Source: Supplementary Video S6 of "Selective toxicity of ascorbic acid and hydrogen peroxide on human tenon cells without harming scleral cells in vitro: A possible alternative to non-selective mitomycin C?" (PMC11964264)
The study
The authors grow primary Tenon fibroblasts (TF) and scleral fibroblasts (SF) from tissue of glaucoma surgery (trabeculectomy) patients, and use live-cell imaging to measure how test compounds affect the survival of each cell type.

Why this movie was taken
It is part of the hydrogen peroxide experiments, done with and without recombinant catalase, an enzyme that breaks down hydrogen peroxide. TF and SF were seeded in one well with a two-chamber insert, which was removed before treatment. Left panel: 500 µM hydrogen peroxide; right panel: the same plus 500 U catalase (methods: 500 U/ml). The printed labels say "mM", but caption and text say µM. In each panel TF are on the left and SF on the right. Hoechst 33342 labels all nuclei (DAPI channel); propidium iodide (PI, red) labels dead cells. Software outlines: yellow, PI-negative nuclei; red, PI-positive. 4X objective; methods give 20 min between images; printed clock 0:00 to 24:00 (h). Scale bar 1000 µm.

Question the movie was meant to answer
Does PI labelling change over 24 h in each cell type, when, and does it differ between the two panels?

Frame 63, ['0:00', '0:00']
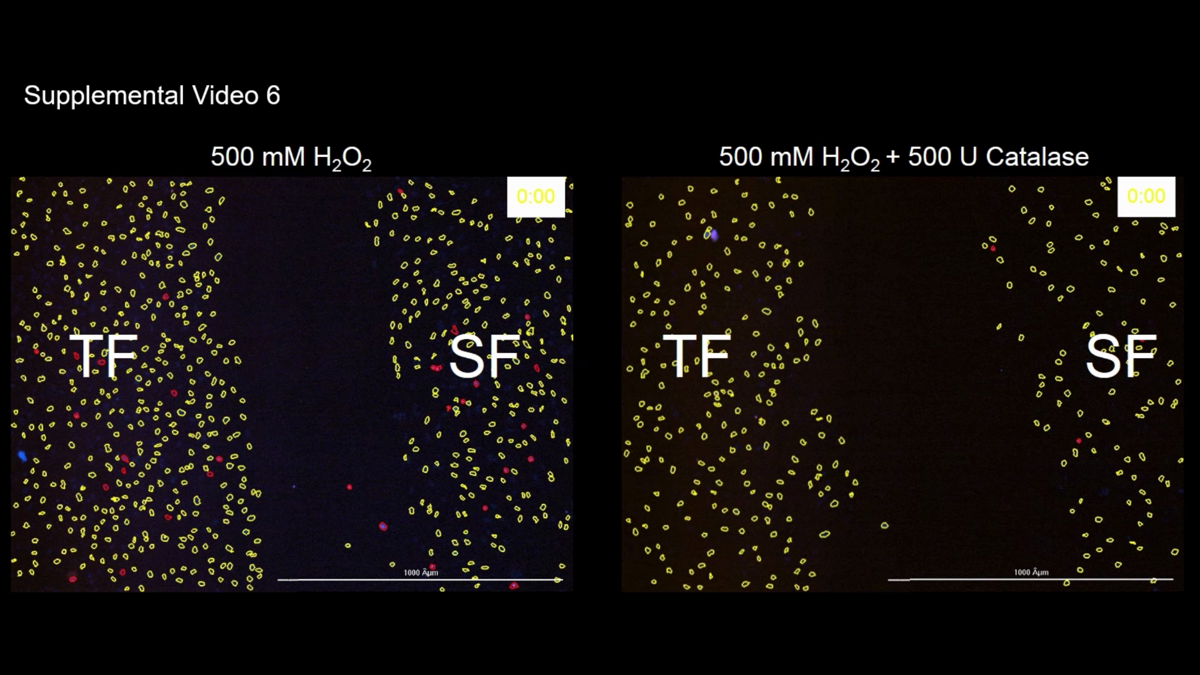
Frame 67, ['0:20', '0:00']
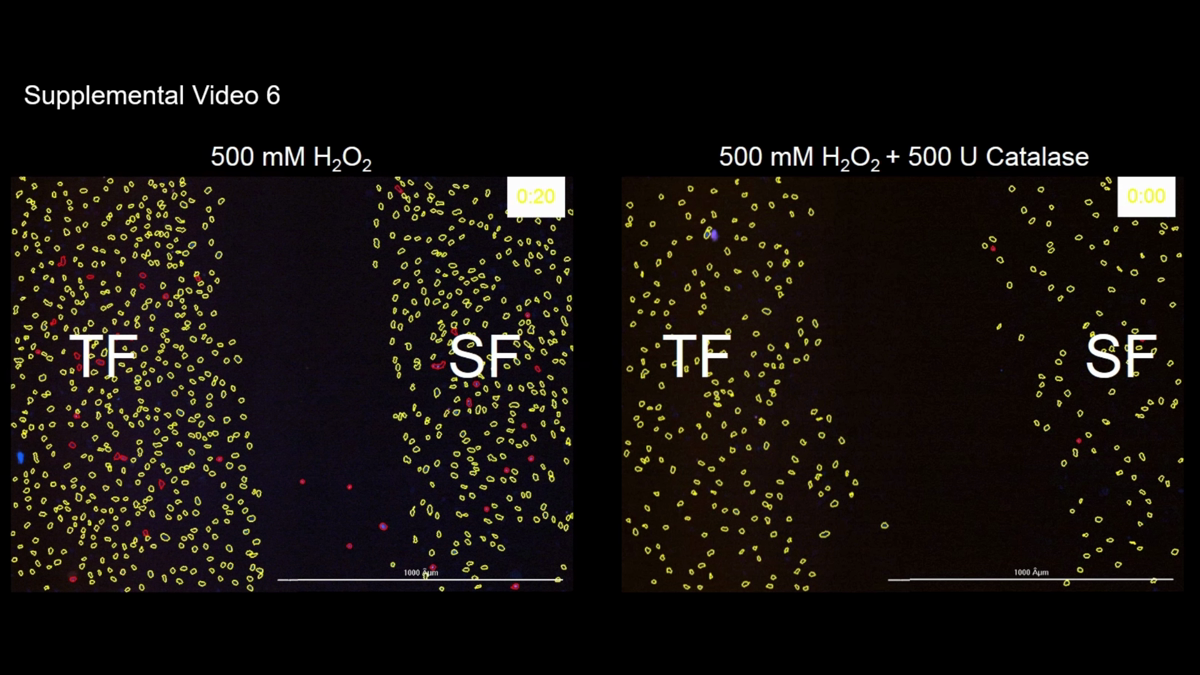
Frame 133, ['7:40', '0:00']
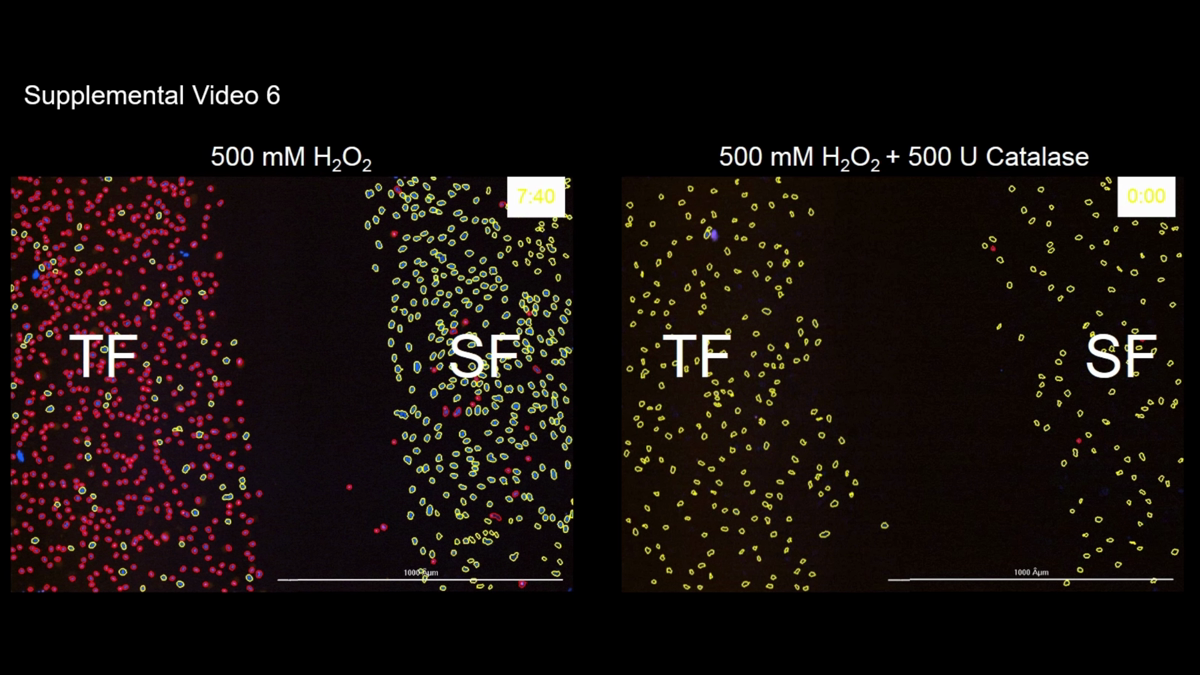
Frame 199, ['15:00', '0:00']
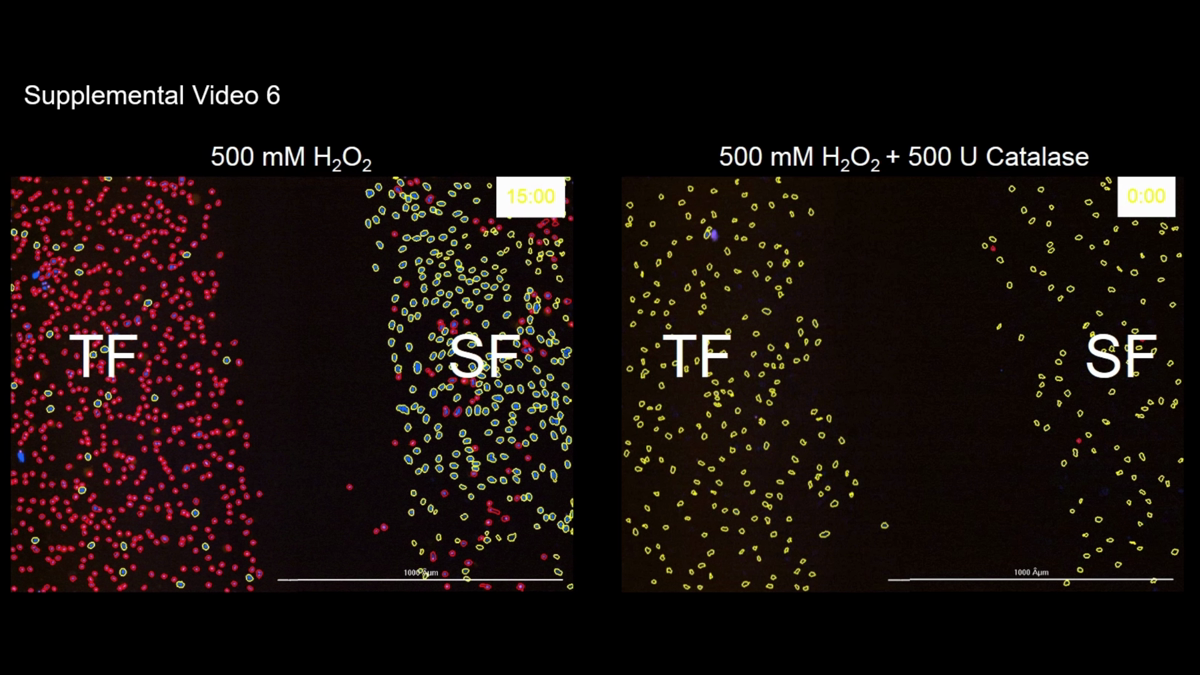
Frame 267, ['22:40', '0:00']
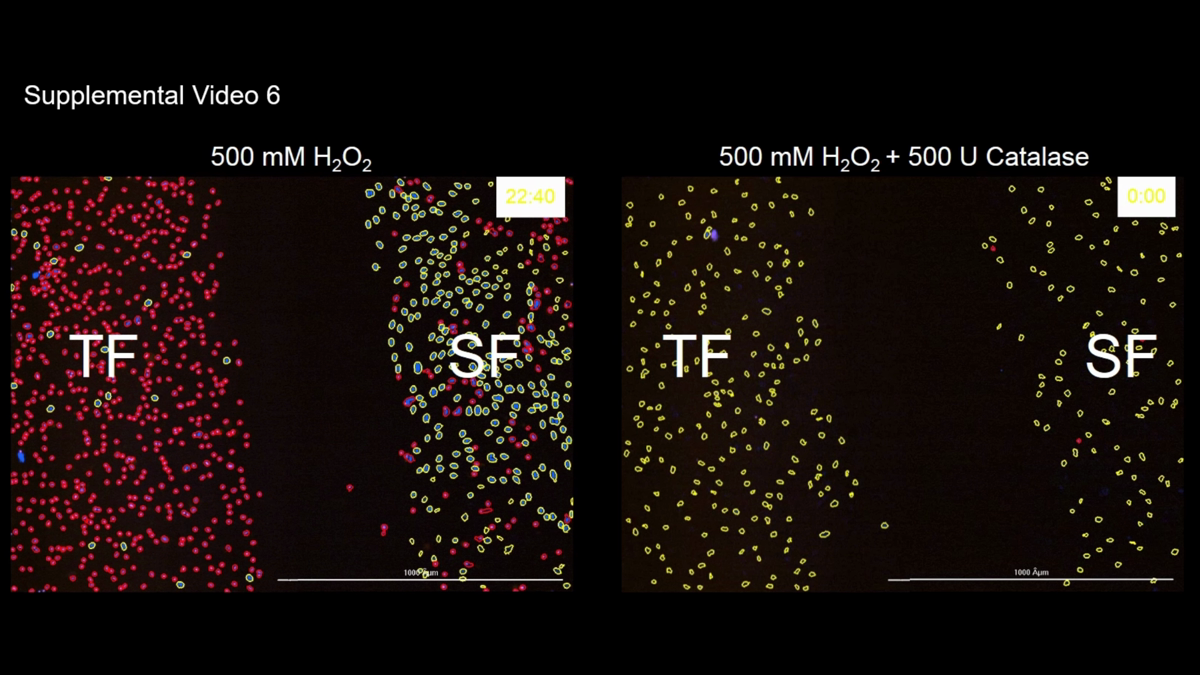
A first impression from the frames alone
Peroxide arrests both fibroblast types, and the surviving SF stay arrested for 24 h. Frames and earlier tracking: between 1:00 and 3:00 a typical nucleus of either type shifts only 2 to 3 µm, before TF become PI-positive. Later, PI-negative SF shift about 1 µm in 2 h and the gap keeps its width. With catalase, nuclei shift 6 to 8 µm in 2 h and SF move into the gap. A PI assay alone would score these SF as healthy. Inference: the lower SF death may hide a lasting sublethal state such as ATP loss, oxidised cytoskeleton or adhesions, or early senescence. Starting density differs between wells, so crowding remains a partial alternative.

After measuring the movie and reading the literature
Peroxide freezes eye cells counted as survivors
In the one hydrogen peroxide well filmed, scleral cells that a dead-cell dye scored as alive had almost stopped moving within about an hour, and 114 of 121 followed at 22-24 h were still motionless, against 85 of 162 when catalase was added; whether they could recover is not known.

The study scores a fibroblast as spared if its nucleus excludes PI. Tests needed to call such cells injured but alive cannot be run here: there is one peroxide well, no untreated or catalase-only well, no washout, no metabolic or senescence marker, and nothing after 24 h.

What is seen is loss of movement. By 0:40-1:20, 335 of 348 TF and 222 of 227 SF in peroxide shift less than 5 um, against 156 of 218 and 61 of 102 with catalase. At 22-24 h, 114 of 121 PI-negative SF are still (median 0.7 um) versus 85 of 162 with catalase (4.5 um). PI-positive cells, which cannot migrate, read 0.4-1.2 um, so the spared SF sit near the dead-cell floor. The stop is not absolute: over 12-24 h, 82 of 135 SF stayed in place, 42 shifted and 11 could not be matched, versus 6 of 172 still with catalase. Shifts cluster near edges where cells die (overlay).

Density does not explain the SF result: nuclei with equal neighbour numbers still differ several-fold, including late (0.5 v 4.3 um). For TF the densest comparable bin differs little (1.5 v 2.0 um, 29 catalase cells), so crowding remains a partial contributor there.

Video S5 is the contrast. Under 4 mM ascorbic acid, PI-negative TF move 4-5 um per 2 h while their neighbours die, and SF move 3-4 um, similar to wells with catalase; dead TF read 0.3-0.4 um. Immobility is therefore not a general prelude to oxidant death in these cells, and catalase alone is unlikely to speed them up.

The interpretation is partly supported. Peroxide as cause is likely. 'Surviving' and 'sublethal' are not shown: PI-positive SF reach 0.41 in this field, about 0.3 in Fig 4d and about 0.87 at 600 uM in Fig S4. Energy failure, cytoskeletal damage, or death without leakage remain inferences, and proliferation was not measured.

The source paper reports PI fractions only. The effect is of a known kind: in PMC4619307 a 30-min peroxide pulse slowed human skin fibroblasts in 4-h time-lapse. In PMC11985536 dermal fibroblasts kept growing after 2 h at 500 uM, so recovery after shorter exposure is plausible. What is left as new is narrow: in this well, scleral cells counted as spared are nearly motionless for a day, which PI does not reveal, and ascorbate does not do this. Decisive tests are density-matched untreated and catalase-only wells, washout, and ATP, F-actin and division readouts beyond 24 h.

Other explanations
1) Crowding. For: the peroxide well starts denser; dense TF bin 1.5 v 2.0 um. Against: SF differ in every matched bin, including 0.5 v 4.3 um at 2-5 neighbours late. Sole cause 0.06.
2) Tracking or video artefact. Against: the same code finds motion in the catalase panel; dead floor is measured. 0.02.
3) Dye or light toxicity. Against: catalase and ascorbate wells carry the same dyes and keep moving. 0.02.
4) Catalase preparation speeds cells up. Against: S5 SF move 3.0-4.4 um without and 2.5-6.0 um with catalase. No catalase-only well. 0.05.
5) PI-negative SF are dead or dying with intact membranes (a reading of their state, compatible with peroxide as cause). For: motion is near the dead floor, PI+ reaches 0.41, 600 uM takes SF to about 0.87 (Fig S4), outline-interior blue rises 25 to 95 (display scale unknown). Against: 117 SF stay PI-negative from 12 to 24 h. 0.35.
6) Early senescence. An onset within 1 h is too fast for it to be the trigger (inference). In PMC11985536 dermal fibroblasts given 500 uM for 2 h kept growing, which speaks against an inevitable lasting arrest, though exposure there was a pulse.

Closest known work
PMC4619307, opened (passages): human skin fibroblasts, 1.2 mM peroxide for 30 min then washout, time-lapse every 30 min for 4 h; peroxide significantly lowered migration speed and resveratrol reversed it. Same: peroxide slows human fibroblasts, antioxidant prevents it, single-cell time-lapse. Differs: higher dose, short pulse, 4 h, skin; PI not followed on the same cells in the passages read.
PMC11985536, opened (passages): human dermal fibroblasts, 500 uM for 2 h; after a single dose cells stay viable and keep growing, recurring doses give senescence. Same dose; differs in pulse exposure and endpoints, and my motility search terms found no migration assay of the stressed cells.
Abstract only, not opened: PMC9979836, peroxide stops tracheal cilia; PMC12731203, tacrolimus slows Tenon fibroblasts.
Left as new: scleral and Tenon cells, continued immobility to 24 h in cells scored PI-negative, and the contrast with ascorbate.

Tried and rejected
Outline linking and nearest-neighbour matching: merged outlines gave false jumps; with it peroxide SF looked only 47-53% in place at 2 h (20% at 4-24 h), and at 22-24 h 0.53 v 0.44 for catalase, a much weaker contrast. Replaced by template matching, which matched 90-100% at 2 h. Catalase 1-3 h rejected (field jump). Blue intensity kept only as suggestive. First S5 run failed on an import, repeated. In S5 at 12 h only 30-56% of nuclei matched, so medians there are rough and the 'still' fraction could be underestimated. S5 speeds are lower than S6 catalase speeds, so movies are compared only within themselves or to their own dead floor.

